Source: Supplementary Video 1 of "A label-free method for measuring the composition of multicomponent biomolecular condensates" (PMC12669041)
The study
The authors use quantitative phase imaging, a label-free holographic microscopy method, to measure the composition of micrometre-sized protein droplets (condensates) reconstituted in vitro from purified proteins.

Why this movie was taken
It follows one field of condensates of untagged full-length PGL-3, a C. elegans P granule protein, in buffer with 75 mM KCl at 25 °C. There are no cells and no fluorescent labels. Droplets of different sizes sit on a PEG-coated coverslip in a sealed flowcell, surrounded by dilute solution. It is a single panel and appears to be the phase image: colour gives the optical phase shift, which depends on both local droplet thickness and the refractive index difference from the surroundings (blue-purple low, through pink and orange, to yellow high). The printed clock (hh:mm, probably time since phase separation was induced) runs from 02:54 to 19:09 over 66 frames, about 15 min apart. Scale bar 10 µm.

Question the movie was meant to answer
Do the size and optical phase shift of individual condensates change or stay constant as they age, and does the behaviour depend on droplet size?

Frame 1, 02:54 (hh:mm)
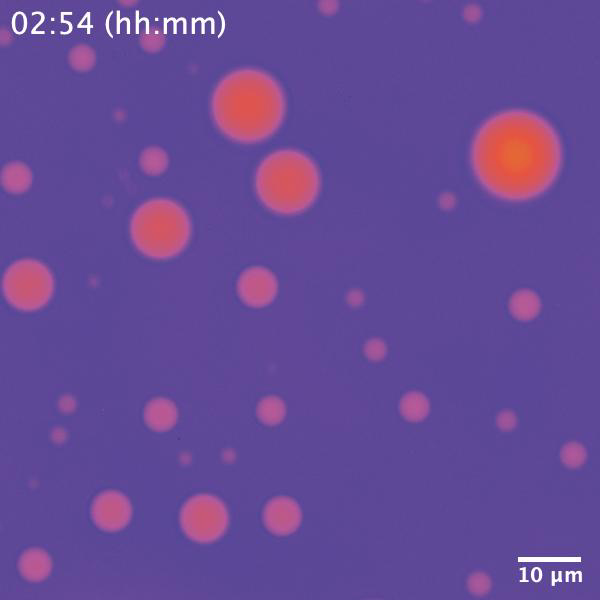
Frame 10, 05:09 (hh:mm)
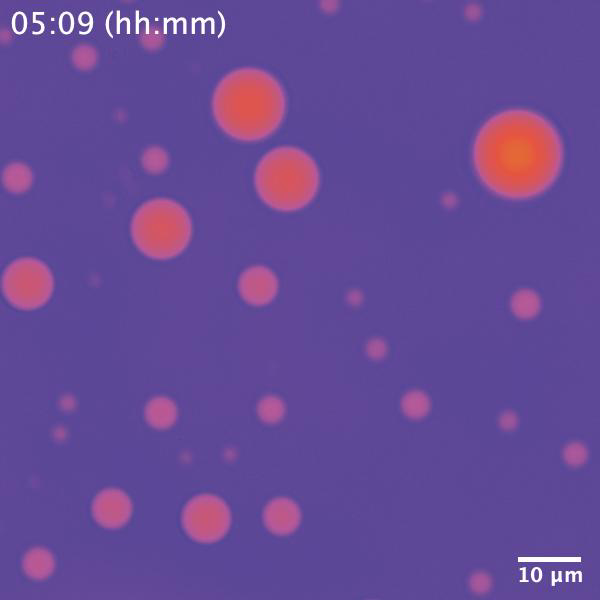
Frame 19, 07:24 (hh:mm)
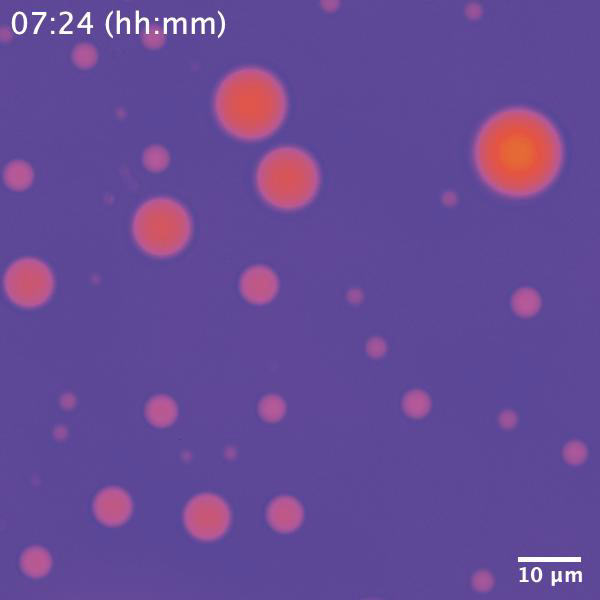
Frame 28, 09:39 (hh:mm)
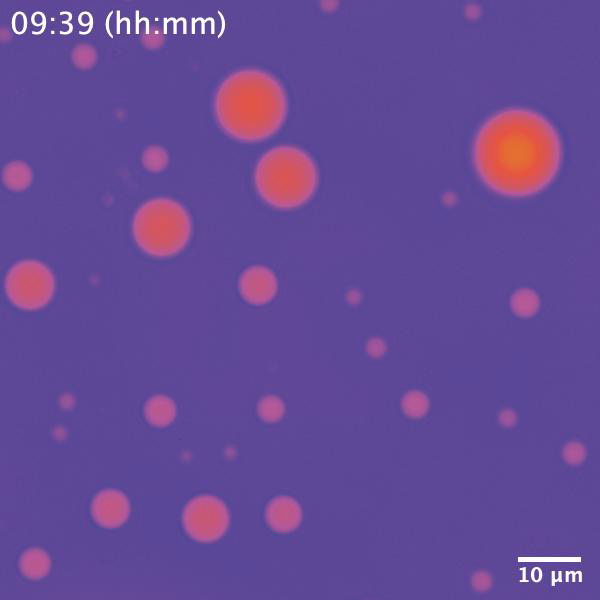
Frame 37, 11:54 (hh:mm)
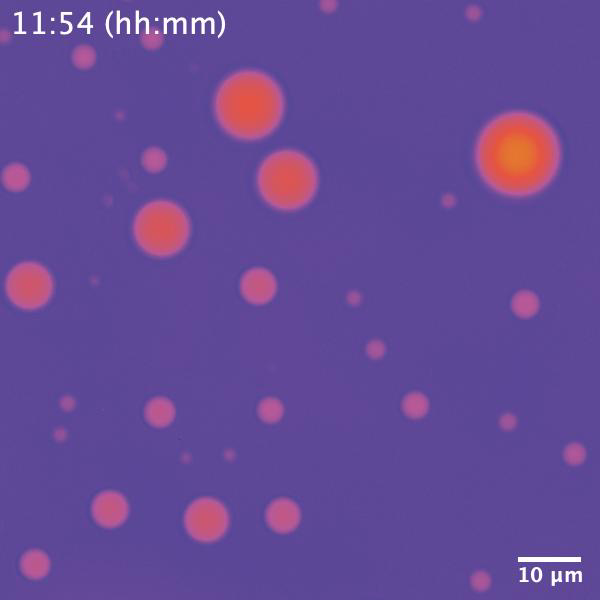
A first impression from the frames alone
Early protein loss scales roughly with surface area, like removal of the same thin shell from every droplet. My earlier estimates of summed-phase loss by 11:54 were about 5% at 14 µm, 15% at 5 µm and 30% near 3 µm. Multiplying lost fraction by diameter gives a nearly constant value, equal to a uniform shell of about 0.12 to 0.15 µm at every size. Diffusion-limited dissolution into a uniform bath would make the lost fraction scale with the inverse square of diameter, so small droplets should have lost far more. By inference, release across the interface may set the rate, rather than diffusion away or curvature-driven ripening. An edge bias that grows with time could mimic the same scaling.

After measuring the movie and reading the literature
Droplet protein loss is not one uniform shell
Small protein droplets lose a larger share of their protein than big ones, but the apparent "same thin shell from every droplet" at 12 hours is a passing midpoint: before about 9 hours small droplets lose far faster, and afterwards small ones slow down while the biggest speed up.

Limits first: this is one field with no replicate, no photobleaching, and the exponent depends on which small droplets are trusted. Transport mechanism is therefore untested.

Ageing PGL-3 droplets shrink, become denser and lose some protein. The first reader proposed that by 11:54 every droplet had lost the same thin shell, implying that crossing the interface sets the rate. The raw losses are right: 5.7% in the largest droplet, 17-18% near 5 µm and 25-30% near 3-4 µm, matching Fig. 3g.

The law behind them is not constant. In 18 complete droplets above 2 µm radius, loss to 08:39 falls as radius to the power -2.13 [1.91-2.5]; the cumulative exponent then slides to 1.35 at 11:39, 1.03 at 13:09 and 0.50 at 15:54. The equivalent shell is threefold thinner on large droplets at 08:39, equal near 13:09, thicker on them later. Slopes before and after 09:09 show why: all 5 largest droplets speed up (0.43 to 1.64% per hour), 4 of 5 intermediate ones do, and 0 of 15 with radius 1.2-2.8 µm do; these slow down. The inverse-radius look at 11:54 is a crossing point, not evidence for an interface step.

Measurements against this: including 25 droplets down to 1.2 µm lowers the early exponent to 1.47 [1.31-1.68], and there a shell fits as well as alternatives at 11:39. Small droplets are focus-sensitive, and the authors cite about 2-15 µm as the working range, but I set the cut after seeing the data. The slowing of small droplets also defeats my first idea of bulk expulsion added to unchanged dissolution.

Bias checks passed: for R>2 µm, margins of 3 to 14 pixels agree, sharpness is stable in the early window, and synthetic droplets return imposed exponents and no false loss.

The authors attribute net loss mainly to adsorption on uncoated chamber surfaces and speculate on ripening. Ripening alone should feed large droplets, yet summed phase in the field falls 4.4% by 08:39 and 9.1% by 11:39; it may contribute. Part of the late change may be optical.

The paper plots these curves and describes the size dependence. R versus R² exchange scaling is established theory (PMC11424094). What remains is the fitted exponent and the opposite late change in large and small droplets, visible in Fig. 3g but not described in what I read. Refitting its source data would test both.

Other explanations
Uniform-shell, interface-limited release (the reader's reading): about 12%. For: p is near 1.2-1.35 at 11:39 and about 1 at 13:09; a shell fits all sizes as well as the alternatives at 11:39. Against: early p about 2.1 for resolved droplets, 1.5 for all, shell threefold thinner on large ones at 08:39. An interface step with a changing driving force is not excluded.

Growing edge, mask or focus bias: about 7%. Against: margins 3-14 px agree for R>2 µm, no false loss in synthetic droplets, sharpness stable within a few percent in the early window. Focus does affect small droplets, so R<2 µm is uncertain.

Ostwald ripening (authors' speculation): plausible contributor, about 30%. For: right direction; small positive R^-3 term in early R>2 µm fits. Against as sole cause: field loses 4.4% of summed phase by 08:39 and 9.1% by 11:39, and no droplet clearly gains.

Adsorption to chamber walls (Supplementary Note 10): favoured source of net loss, about 50%. It does not fix a size law.

Neighbour screening: free-space capacitance model gives exponent 1.16 and follows early data less well than R^-2 (r 0.91 vs 0.97); residuals vs neighbour potential rho -0.39, p 0.10. Inconclusive; the field beyond the frame is unseen.

Late loss partly optical: about 25%. For: apparent rise after 16 h in movie and Fig. 3g. Against: an optical offset common to all sizes would not slow small droplets.

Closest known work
PMC12669041 (source, opened): nearest; same droplets, size-dependent loss plotted and described, exponent and its change over time not analysed.
PMC11424094 (passages opened): theory that interface-limited exchange time grows as R and diffusion-limited as R²; describes Folkmann 2021 and Lee 2021 as a conversion-limited framework. Same scaling argument, for exchange/FRAP rather than ageing loss.
PMC12291466 (passages opened): label-free holography of PopZ droplets whose growth does not fit Ostwald ripening; different protein, population growth not single-droplet loss.
PMC8758715 and PMC11759064 (seen in search only): not opened.
Left as new: only the fitted exponent and the opposite late change in large and small droplets.

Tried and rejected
Mask-threshold radius underestimates small droplets and gave early p 1.85 (R0>1.75 µm); replaced by radius from summed phase. Additive "bulk loss plus unchanged dissolution", my first explanation, rejected because small droplets slow down; the two-window estimate that small droplets stayed near 2.4 %/h is superseded by all-frame slopes. Neighbour screening inconclusive. Four droplets touching or close to the frame edge excluded (0-based 4, 11, 21, 22). Dropping the two largest, or using R 2-3.6 µm only, leaves early p at 2.03-2.17. Interface exchange by photobleaching and a refit of raw phase data could not be run here.

